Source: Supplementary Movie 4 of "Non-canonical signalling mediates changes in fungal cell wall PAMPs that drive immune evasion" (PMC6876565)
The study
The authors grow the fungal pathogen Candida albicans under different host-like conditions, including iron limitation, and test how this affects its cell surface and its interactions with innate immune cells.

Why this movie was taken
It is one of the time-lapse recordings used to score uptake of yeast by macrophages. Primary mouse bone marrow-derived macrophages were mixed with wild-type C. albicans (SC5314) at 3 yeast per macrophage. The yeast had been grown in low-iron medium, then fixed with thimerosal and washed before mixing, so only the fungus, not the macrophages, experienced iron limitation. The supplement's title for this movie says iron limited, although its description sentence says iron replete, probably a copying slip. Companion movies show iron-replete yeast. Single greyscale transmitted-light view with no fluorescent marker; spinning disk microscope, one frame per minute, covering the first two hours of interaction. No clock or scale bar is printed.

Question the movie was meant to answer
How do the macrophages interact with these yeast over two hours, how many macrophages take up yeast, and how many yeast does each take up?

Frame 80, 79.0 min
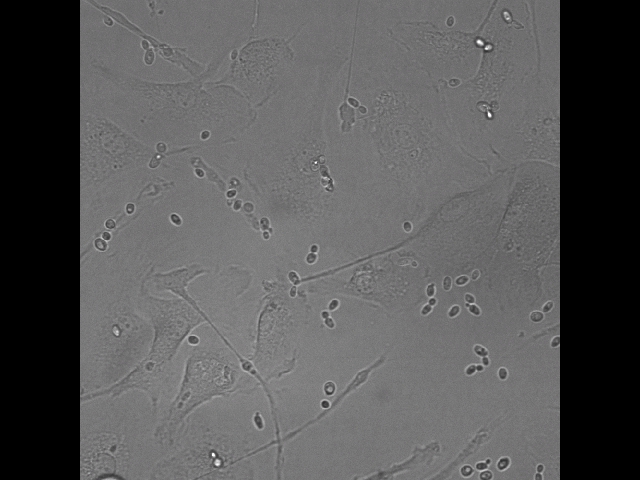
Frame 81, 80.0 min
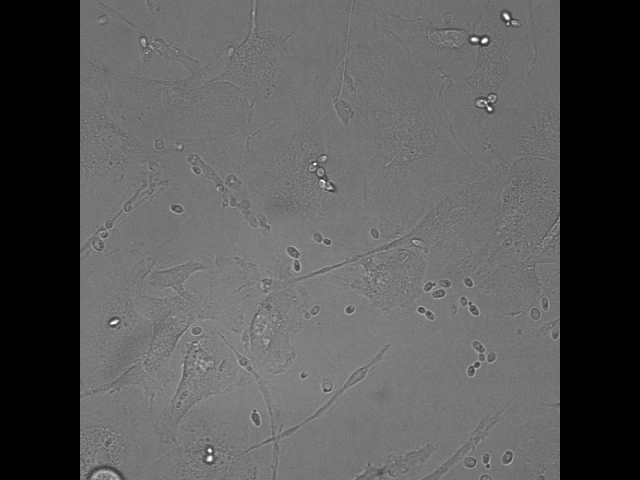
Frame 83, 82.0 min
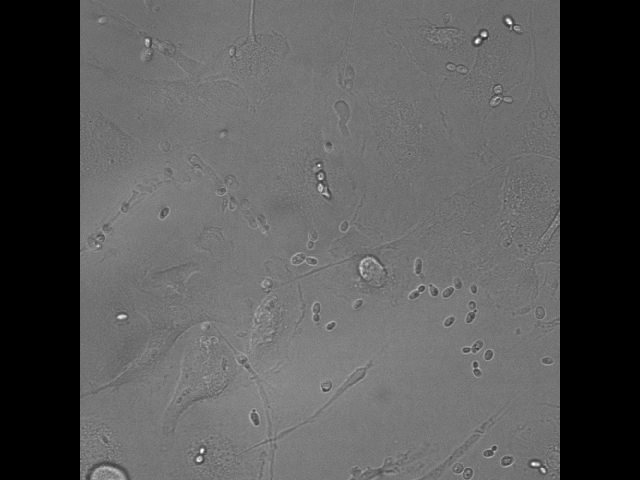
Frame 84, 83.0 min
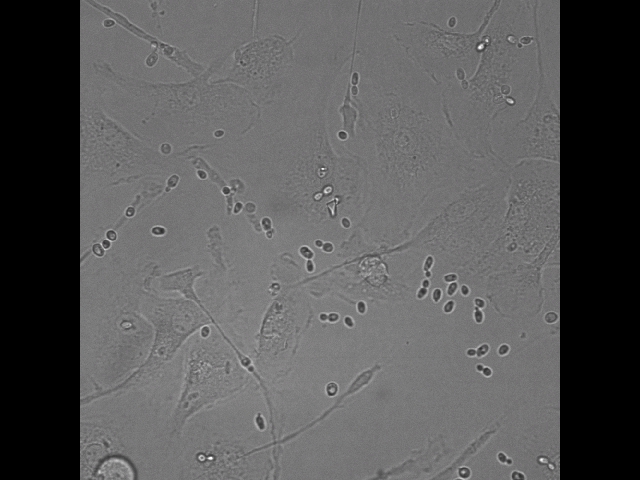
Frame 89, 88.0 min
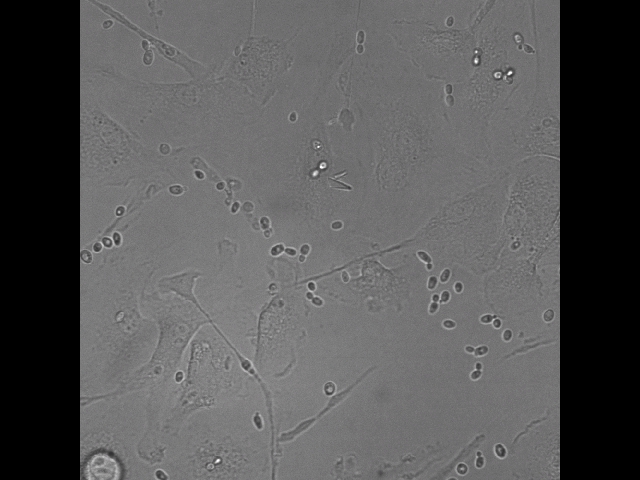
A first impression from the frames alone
Yeast that appear to have entered macrophages fade over about 20–30 min; one ends as a much smaller ringed body. The frames show the budded pair dark and distinct within the granular cell at 72–79 min, weaker at 83–88 min, barely visible at 92–96 min and not visible from 99 min. Free yeast in the same frames (83, 96, 99 min) stay dark and sharply fringed, so a general focus change is a poor explanation. In the triangular cell, a yeast-sized dark oval (83–88 min) is replaced at about the same place by a small ring with a dark centre (106–120 min), roughly half its width. Inference: the fungal body may lose refractive index or volume soon after entry, for example if the thimerosal-killed cell leaks its contents in an acidifying phagosome, or the phagosome may shrink tightly around it. Other possibilities are movement out of focus inside the cell, masking by granules, or the small ring being an unrelated vesicle. If the fading is real, late scoring in transmitted light would undercount eaten yeast, and any iron effect on wall strength could change how fast they disappear.

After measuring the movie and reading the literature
Dead yeast empty into ghosts inside macrophages
Some killed Candida yeast that appear to have been eaten by mouse macrophages lose most of their dark interior over tens of minutes, leaving pale shells or tiny dots, while yeast outside the cells stay unchanged.

Whether these yeast are truly inside the macrophages cannot be tested: there is one focal plane and no membrane or wall marker. No rate or iron comparison was measured. Within those limits, some killed yeast really do lose their dark interior.

Of the reader's two examples, one holds up. The single yeast flickers with focus at the macrophage's edge for nearly an hour, then at frame 75 becomes a dark oval within the cell, shrinks from about frame 92, and leaves a small ring with a dot. Its dark core falls from 39.5 to 7.5 pixels, while two stationary free yeast stay at 76-85. Two poor frames break the track, and the final value is close to that of ordinary granules, so the ring's identity is probable, not proven.

The budded pair dims within about five minutes, holds steady to frame 98, then cannot be told from granules. A gradual fade is not confirmed for it. A slim dark body in the same cell does not fade at all.

The clearer evidence comes from the iron-replete movies. In Movie 2, three of four measured yeast in one macrophage lose about 70% of their dark core and two of these end as yeast-shaped outlines holding a dot; the fourth was already small when measured. A later budded pair in that cell remains darker, although it too declines from 54 to 38 pixels. In Movie 1 one yeast passes by eye from solid to part-emptied to a clear shell with a dark crescent beside others that stay dark. Movie 3 shows outlines only. Altogether five followed yeast in three macrophages, from three of four movies.

Emptying by leakage or digestion is the best account. Focus alone would not leave a sharp shell and dot beside unchanged neighbours. Acid and enzymes are untested here, but phagosomes with otherwise killed Candida acidify within minutes and hold active protease by 30 minutes (PMC4324242), which fits.

The source paper counts uptake at one and two hours and, in the passages and supplements searched, does not mention this. Late counts may miss some yeast. The clearest cases being iron replete gives no support to an iron-dependent loss. Emptying of dead yeast is an expected fate; what is left as new is the label-free sequence and its unevenness within one cell. A wall dye with a cytoplasmic dye and z-stacks, with and without blocked acidification, would decide it.

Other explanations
1. Focus or height change alone (about 12%; certainly contributes). For: the single yeast flickered with focus before frame 75; fields in all movies alternate in focus. Against: no recovery over 46 frames; shells with a sharp dot lie beside yeast that stay dark.
2. Index matching by host cytoplasm with no change in the yeast (about 5%). Could explain the pair's early drop; does not explain part-emptied and clear shells.
3. Masking by granules (about 40% for the pair after frame 98). Not testable here.
4. The main-movie ring is an unrelated vesicle and the yeast left the plane (about 35% for that object). For: gap at 99-100, about 9 px shift, late area near the granule level. Against: core already shrinking by 92-98; no full yeast seen in that cell later.
5. Fixation or light emptying all yeast (under 5%). Against: free yeast flat.
6. Iron-dependent wall weakness: untested; clearest cases are iron replete, which gives it no support.

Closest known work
Nearest opened: PMC4324242 (by keyword). Same: killed C. albicans in mouse macrophages including BMDM, 1-min live imaging; phagosomes with heat-killed yeast acidify in 2.2-3.5 min and 80-97% with killed yeast are cathepsin-positive from 30 min. Differs: heat or UV killing, fluorescent maturation markers; passages read do not describe loss of contrast. Left as new: the label-free sequence from solid yeast to shell with dark remnant, uneven between yeast in one cell.
PMC9589029 (opened by keyword): timing of uptake and acidification (median 2 min), includes heat-killed C. albicans; no emptying in passages read.
Abstract only: PMC4006850 (heat-killed C. glabrata in acidified matured phagosomes), PMC4238376 (video of Candida parapsilosis uptake), both a check.
From memory, untested: stained 'ghost' assays of dead phagocytosed Candida, and phagosome shrinkage with other cargo. Searches in checks gave no direct match.

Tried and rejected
Integrated-darkness measure failed on a frame without reference yeast; replaced by patch SD and dark-core area. Patch SD is a weak test: it does not fall in 2 of 4 Movie 2 yeast, and the pooled 'other yeast' reference includes bright yeast on top of cells. Movie 2 pair value at frame 76 (SD 39.7) discarded, bright neighbour. A Movie 2 area of 0 at frame 106 is a failed segmentation. Dark dots beside a bright yeast in the upper-left cell look like nucleoli, not remnants. Positions were hand-marked and unblinded. Automatic counting of all eaten yeast, needed for a rate or an iron comparison, was not done.

